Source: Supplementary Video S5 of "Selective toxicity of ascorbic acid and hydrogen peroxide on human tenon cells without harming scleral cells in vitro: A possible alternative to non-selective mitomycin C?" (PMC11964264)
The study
The authors grow primary human fibroblasts from Tenon tissue (TF) and sclera (SF) of glaucoma patients undergoing trabeculectomy, and use live-cell imaging to test how mitomycin C, ascorbic acid (AA) and hydrogen peroxide affect the two cell types.

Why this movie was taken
It is part of the experiments adding recombinant catalase, an enzyme that breaks down hydrogen peroxide, to AA-treated co-cultures. TF and SF were seeded in separate compartments of an insert in one well; the insert was removed and treated medium added. Left video: 4 mM AA. Right video: 4 mM AA + 500 U catalase (per ml in the methods). In each, TF are on the left and SF on the right. Hoechst 33342 labels all nuclei; propidium iodide (PI) labels dead cells. Circles are software outlines: yellow, PI-negative nuclei; red, PI-positive nuclei. 4X objective; images every 20 min according to the methods; printed clock 0:00 to 24:00 (hours). Scale bar 1000 µm.

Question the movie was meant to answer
How do the number of nuclei and their PI status change over 24 h in each cell type in AA, with and without catalase?

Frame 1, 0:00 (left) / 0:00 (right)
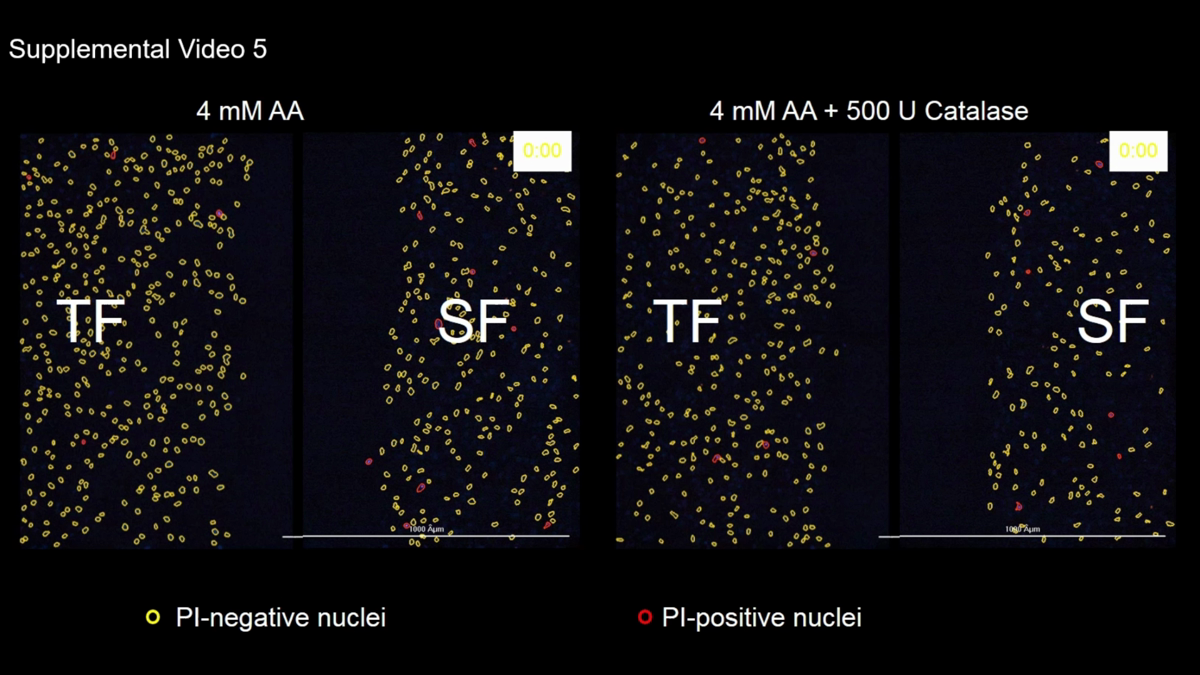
Two populations of human eye fibroblasts share one well and medium: Tenon fibroblasts (TF), from the connective tissue that scars after glaucoma surgery, and scleral fibroblasts (SF), from the eye wall. Healthy fibroblasts adhere, crawl into open space and divide, and they clear peroxide with their own catalase, glutathione peroxidases and peroxiredoxins. Millimolar ascorbate is known from other work to generate hydrogen peroxide in culture (PMC3404974), helped by trace metals. Peroxide enters cells, where reaction with iron can damage DNA and membranes. Added catalase is a large protein that should act mainly outside cells, so it tests whether peroxide in the medium mediates any AA toxicity, and whether TF and SF differ in sensitivity.

At 0:00 both cultures are largely viable. Hoechst enters every cell, whereas PI reaches DNA only once the plasma membrane fails, and nearly all nuclei exclude it. The few PI-positive nuclei occur in both cell types with and without catalase, so they probably reflect seeding or insert removal rather than AA. The cells still border the nearly empty gap left by the insert. More nuclei are outlined among TF than among SF, and fewest among SF in the catalase well, but many dim Hoechst-stained SF nuclei still lie without outlines, so these numbers are not yet cell counts.

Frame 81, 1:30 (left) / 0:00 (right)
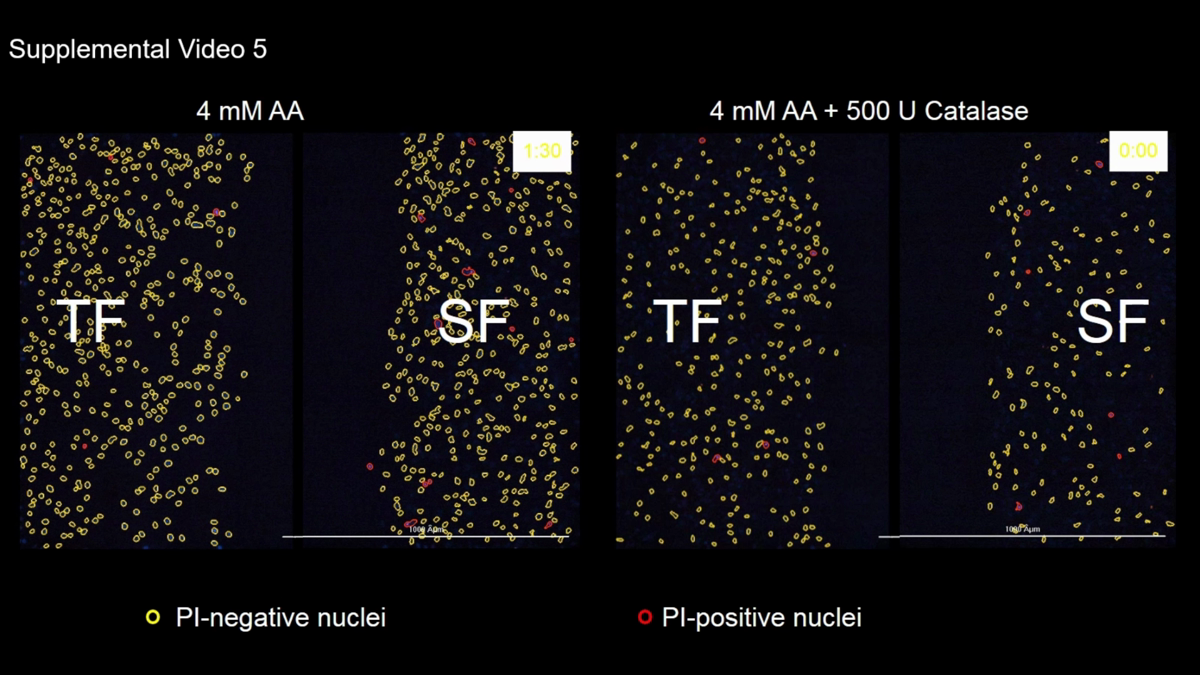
In the AA-only well, SF are still taking up Hoechst rather than multiplying. Outlined PI-negative SF nuclei rise from about 210 at 0:00 to 280 by 1:00 and climb further by 1:30, and they appear between existing ones throughout the sheet, where dim, un-outlined nuclei could already be seen at the start. Human fibroblasts typically need about a day to divide, and the gap edge has barely moved, so neither division nor migration explains this rise. As dye binds DNA, dim nuclei cross the detection threshold, which would also enlarge the outlines, as seen in TF. TF numbers rise much less, perhaps because more TF were already detectable. The first frame is therefore a poor baseline for cell number.

PI-positive nuclei remain few in both cell types, and the handful of changes in SF include spots already faintly visible at the start. Membranes therefore remain largely intact at 1:30, although this does not exclude earlier oxidative injury. The catalase well is still at 0:00, so protection cannot yet be judged.

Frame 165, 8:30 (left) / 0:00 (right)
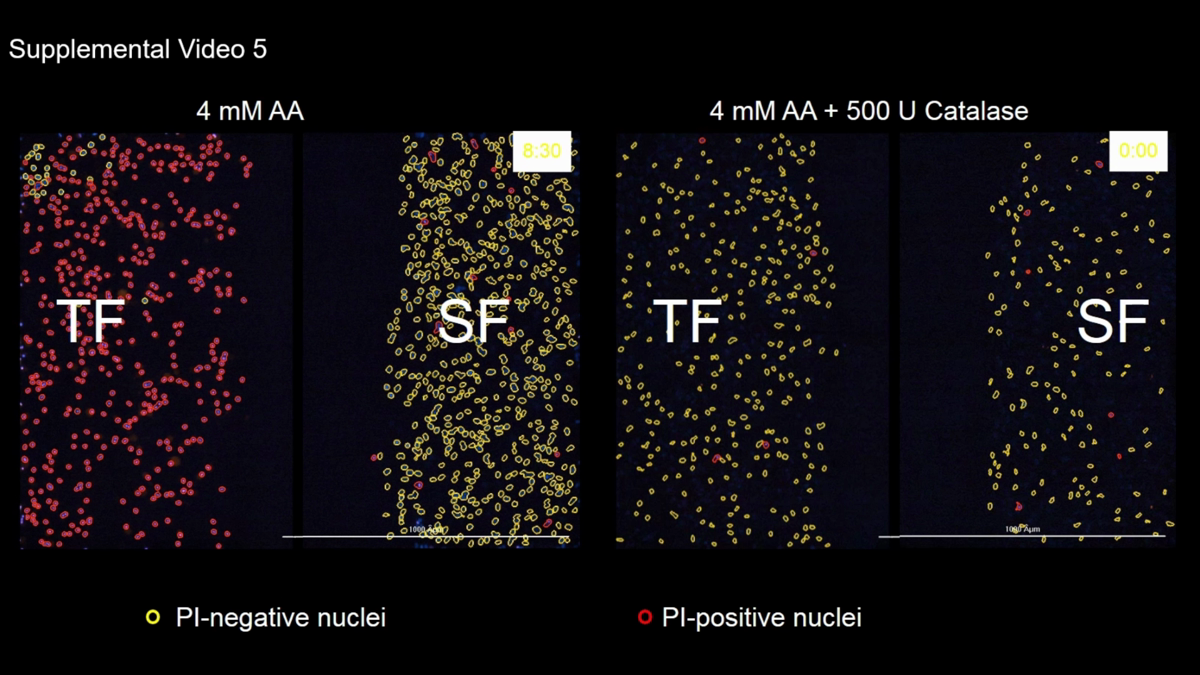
Tenon fibroblasts are dying en masse while scleral fibroblasts in the same medium survive. PI enters only a handful of TF by 2:30, mostly in the lower part of the sheet, then many along the gap and lower sheet by 3:30, and about three quarters of all TF by 5:00. At 8:30 roughly 20 PI-negative TF persist, mainly in the crowded far upper corner. Dead nuclei become rounder and slightly smaller but stay in place, so membranes fail before cells detach; PI cannot distinguish primary necrosis, ferroptosis or late apoptosis.

The delay need not mean slow oxidant build-up: in this study's peroxide movie, TF given peroxide directly also take about 5 h to become half PI-positive, so much of it may be the time from injury to membrane failure. Crowding may spare the far corner, but death time follows position in the sheet more closely than local crowding, so a gradient or spreading death signals remain possible.

SF remain overwhelmingly PI-negative, even along their own gap edge, so edge exposure alone cannot explain TF death. In cancer lines, resistance to AA tracks catalase activity (PMC3404974); stronger peroxide clearance or less reactive iron might protect SF too. SF are also somewhat denser than TF here, which may contribute. The catalase well remains at 0:00, leaving peroxide's role untested.

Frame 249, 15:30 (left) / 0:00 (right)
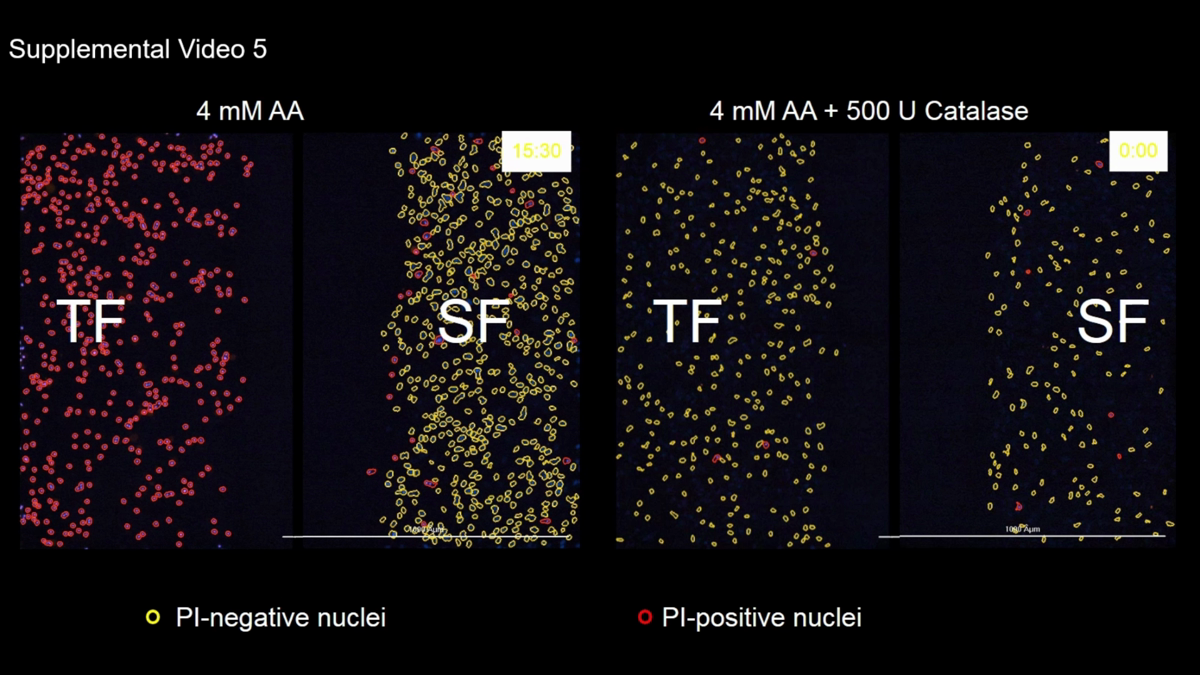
The Tenon fibroblast population is now lost: the crowded corner that outlasted the rest dwindles to a few PI-negative nuclei by 9:30, and essentially none remain by 12:00. Whatever spared that corner, its crowding or its distance from the gap, delayed death rather than preventing it. About 350 dead TF nuclei stay in place, close to the number outlined before the killing, so the cell remnants have not detached.

Scleral fibroblasts remain mostly PI-negative, but from about 12:00 they begin dying one by one, chiefly along the gap; PI-positive SF rise from about 11 to 25, forming a broken row by 15:30. Edge cells have fewer neighbours to help remove peroxide; delayed effects of earlier injury, or products from dead TF, could also contribute. Edge position alone does not explain TF death, but it does appear to raise risk in SF.

The surviving SF, about 450, shift within their sheet yet barely enter the gap, so viability does not mean normal migration. The catalase well is still at 0:00.

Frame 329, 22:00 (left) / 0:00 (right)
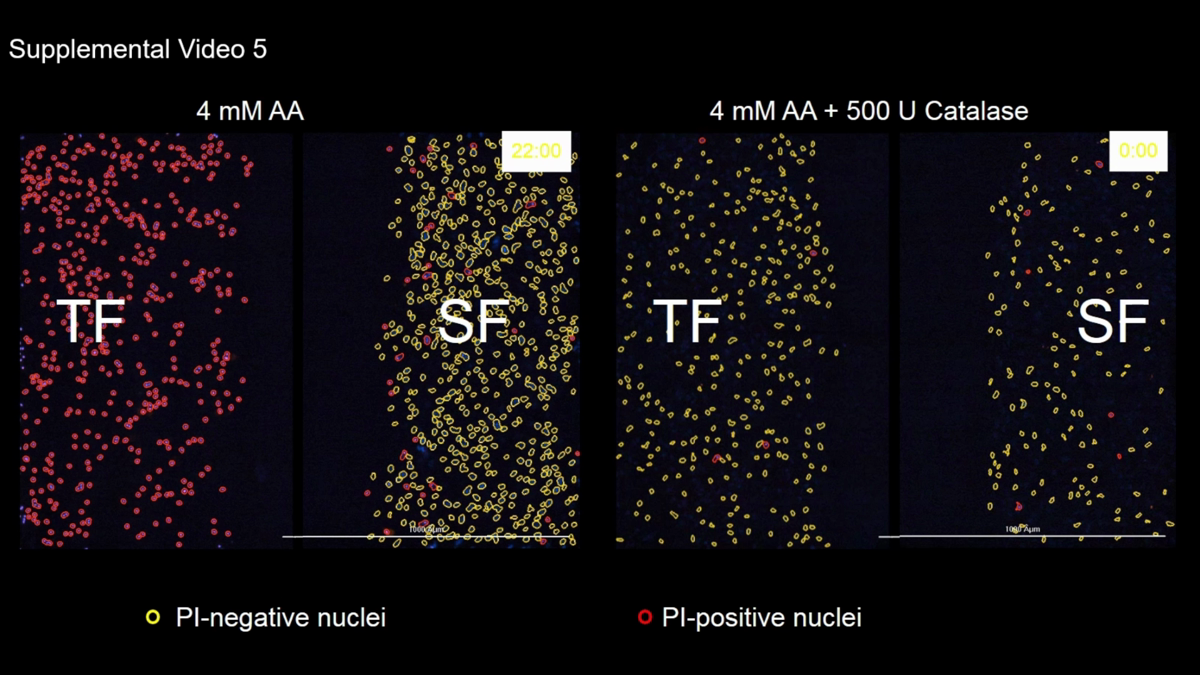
The scleral fibroblasts (SF) are holding out in AA, losing only scattered cells and showing no wave like the one that took the Tenon fibroblasts (TF) within hours. Between 15:30 and 22:00 a few more SF near the gap turn PI-positive, mostly in small groups just behind the edge, while the interior stays overwhelmingly PI-negative. The oxidant load has probably passed its peak as ascorbate is used up and SF clear peroxide, leaving mainly delayed deaths among already injured cells; intrinsic resistance to a continuing load would look the same.

Several dead edge nuclei keep their positions while living neighbours rearrange around them, and a few PI-negative SF now sit slightly farther into the gap. SF therefore keep some motility, but the sheet does not close the space. PI-negative numbers show no clear rise, so net growth is not evident.

The TF remain uniformly PI-positive, with no recovery or repopulation. The catalase well is still at 0:00, so peroxide's role remains untested here.

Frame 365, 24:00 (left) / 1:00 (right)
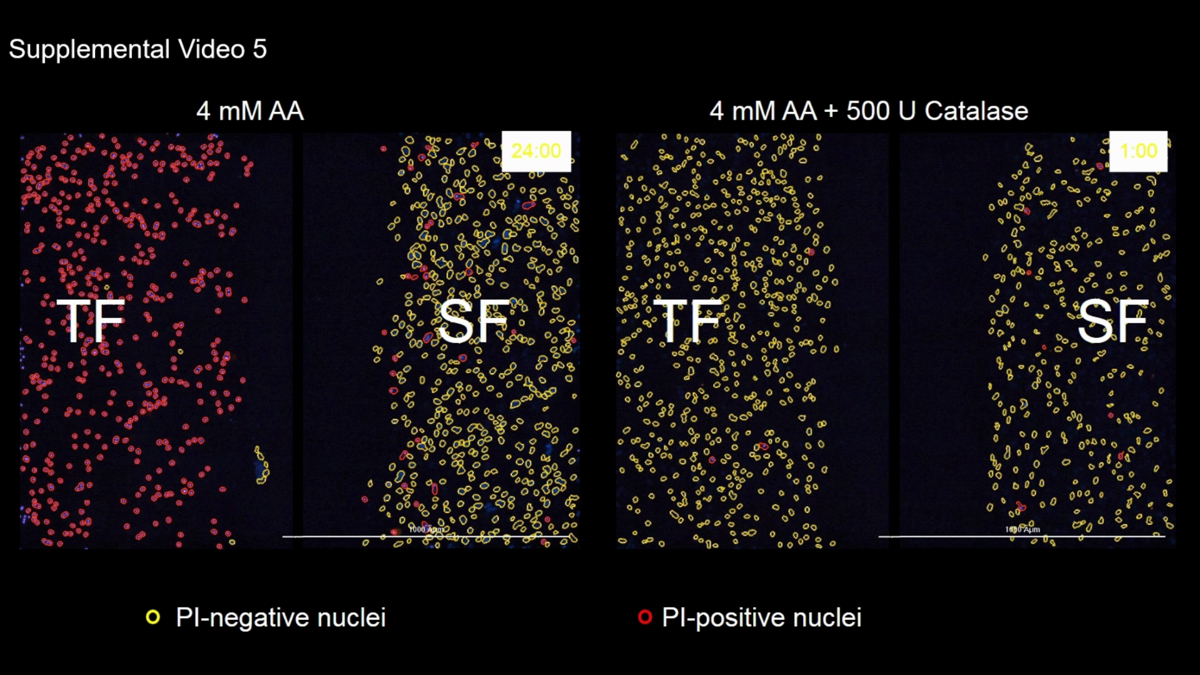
At the end of the 24 h in AA alone, Tenon fibroblasts (TF) are still dead and scleral fibroblasts (SF) still mostly exclude PI, with only isolated further deaths. This sustained difference fits SF tolerating the oxidant better, though PI cannot show whether they still function normally. In the TF gap a diffuse Hoechst-stained haze appears by 22:30, and by 23:30 its rim begins to be outlined as if it were PI-negative nuclei, forming a curved cluster by 24:00. This is probably drifting dye-binding material rather than returning cells, since neither division nor migration would populate the gap this quickly; the tiny PI-negative outlines among the dead TF are probably misclassified remnants.

The catalase well has now started. Its PI-negative TF and SF nuclei rise sharply by 1:00 throughout both sheets without edge advance, again probably Hoechst uptake. TF rise strongly too, from about 280 to 420, so TF are not more readily detected at the outset in every well. PI-positive nuclei remain few, but TF death with AA alone became evident only after about 2:30, so protection is still untested.

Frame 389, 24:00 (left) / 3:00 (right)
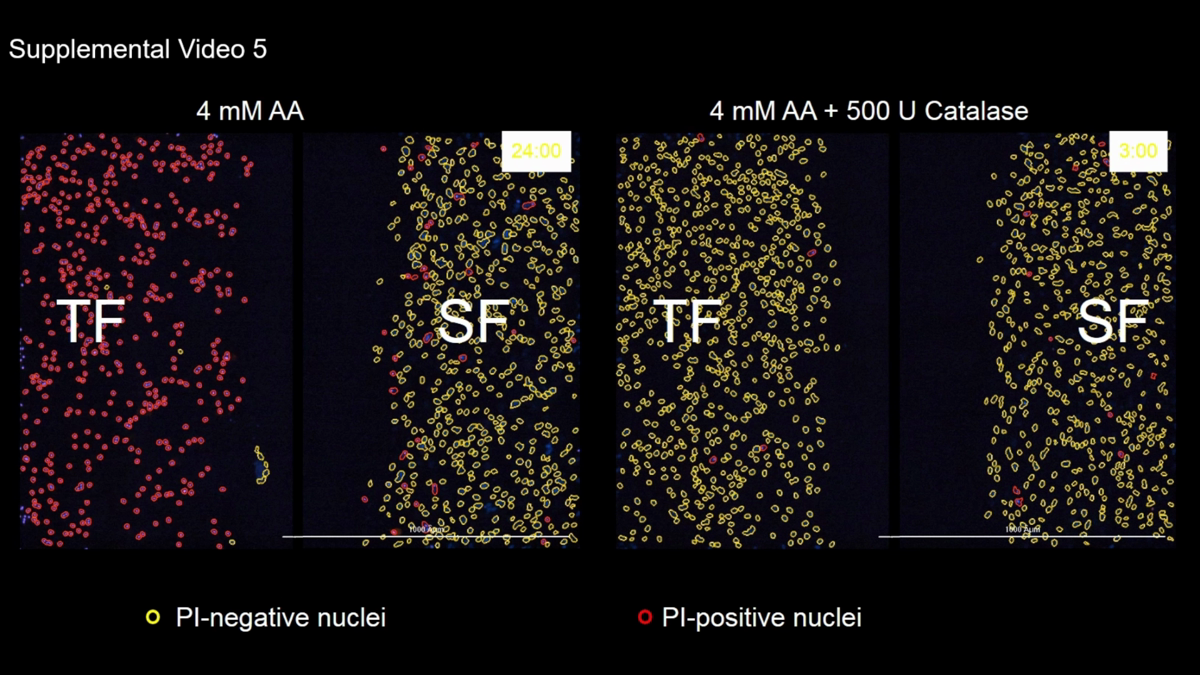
Catalase appears to be keeping Tenon fibroblasts (TF) alive past the time when AA alone began to kill them. In the AA-only well, PI had entered a handful of TF by 2:30 and about 20 more than at the start by 3:00, near the gap and in the lower sheet. Here the same regions still exclude PI at 3:00, and the few PI-positive TF are largely those already present at 1:00. This is the first sign that peroxide in the medium drives TF death, with catalase probably destroying it before it overwhelms the cells. The lead is short, however, and a delay would look the same; 5:00, when most TF had died in AA alone, is the stronger test. The wells also differ: once stained, this TF sheet proves roughly 1.5 times as dense as the AA-only one, and density itself might slow death.

Scleral fibroblasts (SF) stay overwhelmingly PI-negative, with only isolated changes. Their outlined nuclei keep filling in throughout the sheet while its edge stays put, so Hoechst uptake probably continues. TF numbers level off sooner, suggesting that TF reach detectable staining faster. SF counts before about 3:00 therefore remain a poor baseline for growth.

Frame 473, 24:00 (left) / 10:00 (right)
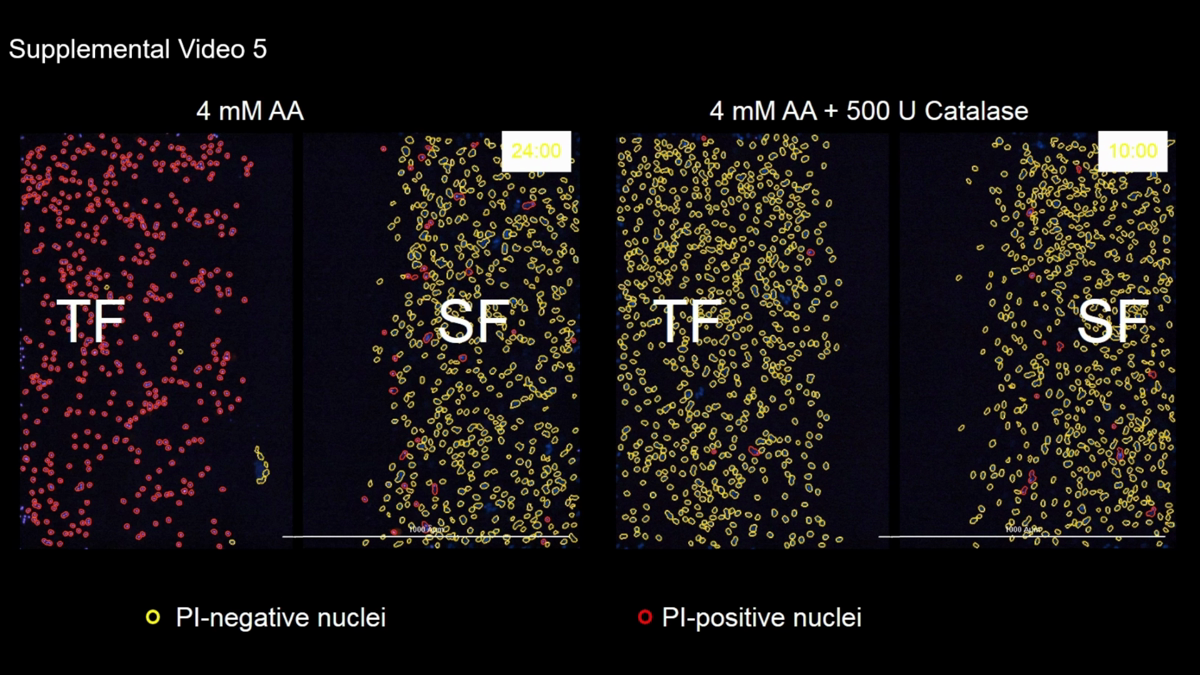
Catalase is keeping Tenon fibroblasts (TF) alive through the hours when AA alone destroyed them. At 5:00, when about three quarters of TF had died without catalase, this sheet excludes PI almost throughout. It still does at 10:00, when only a few TF survived in AA alone. This strongly supports extracellular peroxide as the main driver of TF death: ascorbate itself is not enough to kill TF over this period if catalase removes its peroxide. The higher density of this sheet is an unlikely alternative, because TF sheets about as crowded die within hours in the same study's movie of added peroxide. The remaining uncertainties are later toxicity and any protein effect unrelated to enzyme activity.

Scleral fibroblasts (SF) acquire only a few scattered PI-positive nuclei. A benefit to them is not yet clear, because SF in AA alone had just as few at this time. A few PI-negative SF move slowly but persistently into the gap, the two farthest by roughly 85 and 125 µm over seven hours, so they retain motility. Most SF and the TF front barely advance, and neither population shows clear net growth; survival has not yet become gap closure.

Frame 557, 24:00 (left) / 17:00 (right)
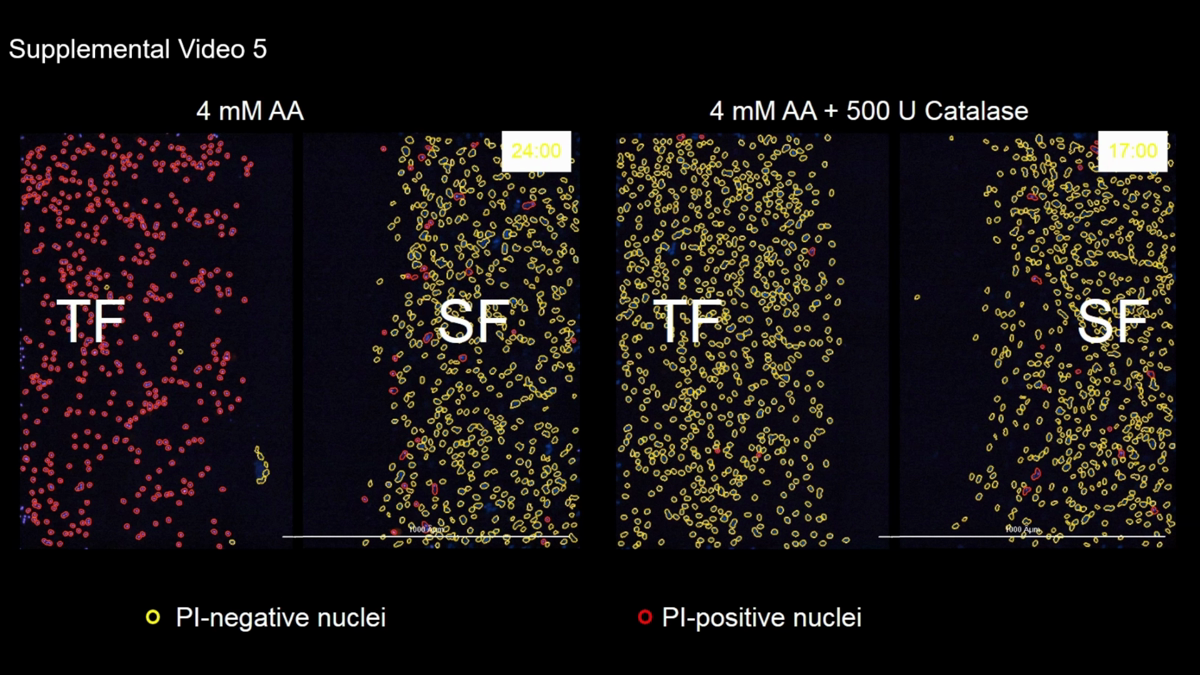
Tenon fibroblasts (TF) have now outlasted the whole course of the AA killing: without catalase essentially none excluded PI by 12:00, yet at 17:00 this sheet is still PI-negative almost throughout, with no wave starting. That weakens the idea that catalase only delays death. The enzyme has probably kept peroxide low until much of the ascorbate had oxidised.

Scleral fibroblasts (SF) may also benefit. In AA alone, dead SF formed a broken row along the gap between 12:00 and 15:30 and PI-positive SF rose to about 25; here they stay scattered at about 13, suggesting that peroxide contributed to those edge deaths too.

One SF crawls about 150 µm into the gap, nearly all before 14:30, and then pauses; a second follows by about 140 µm, both plausible fibroblast speeds. Two other SF in the gap lose their outlines between 16:00 and 17:00 without turning PI-positive, but their dim Hoechst-stained nuclei remain, one at the border of the field, so they have not died or detached. Both sheet fronts otherwise hold, and neither population clearly grows. Without an untreated well, this limited migration cannot be blamed on AA.

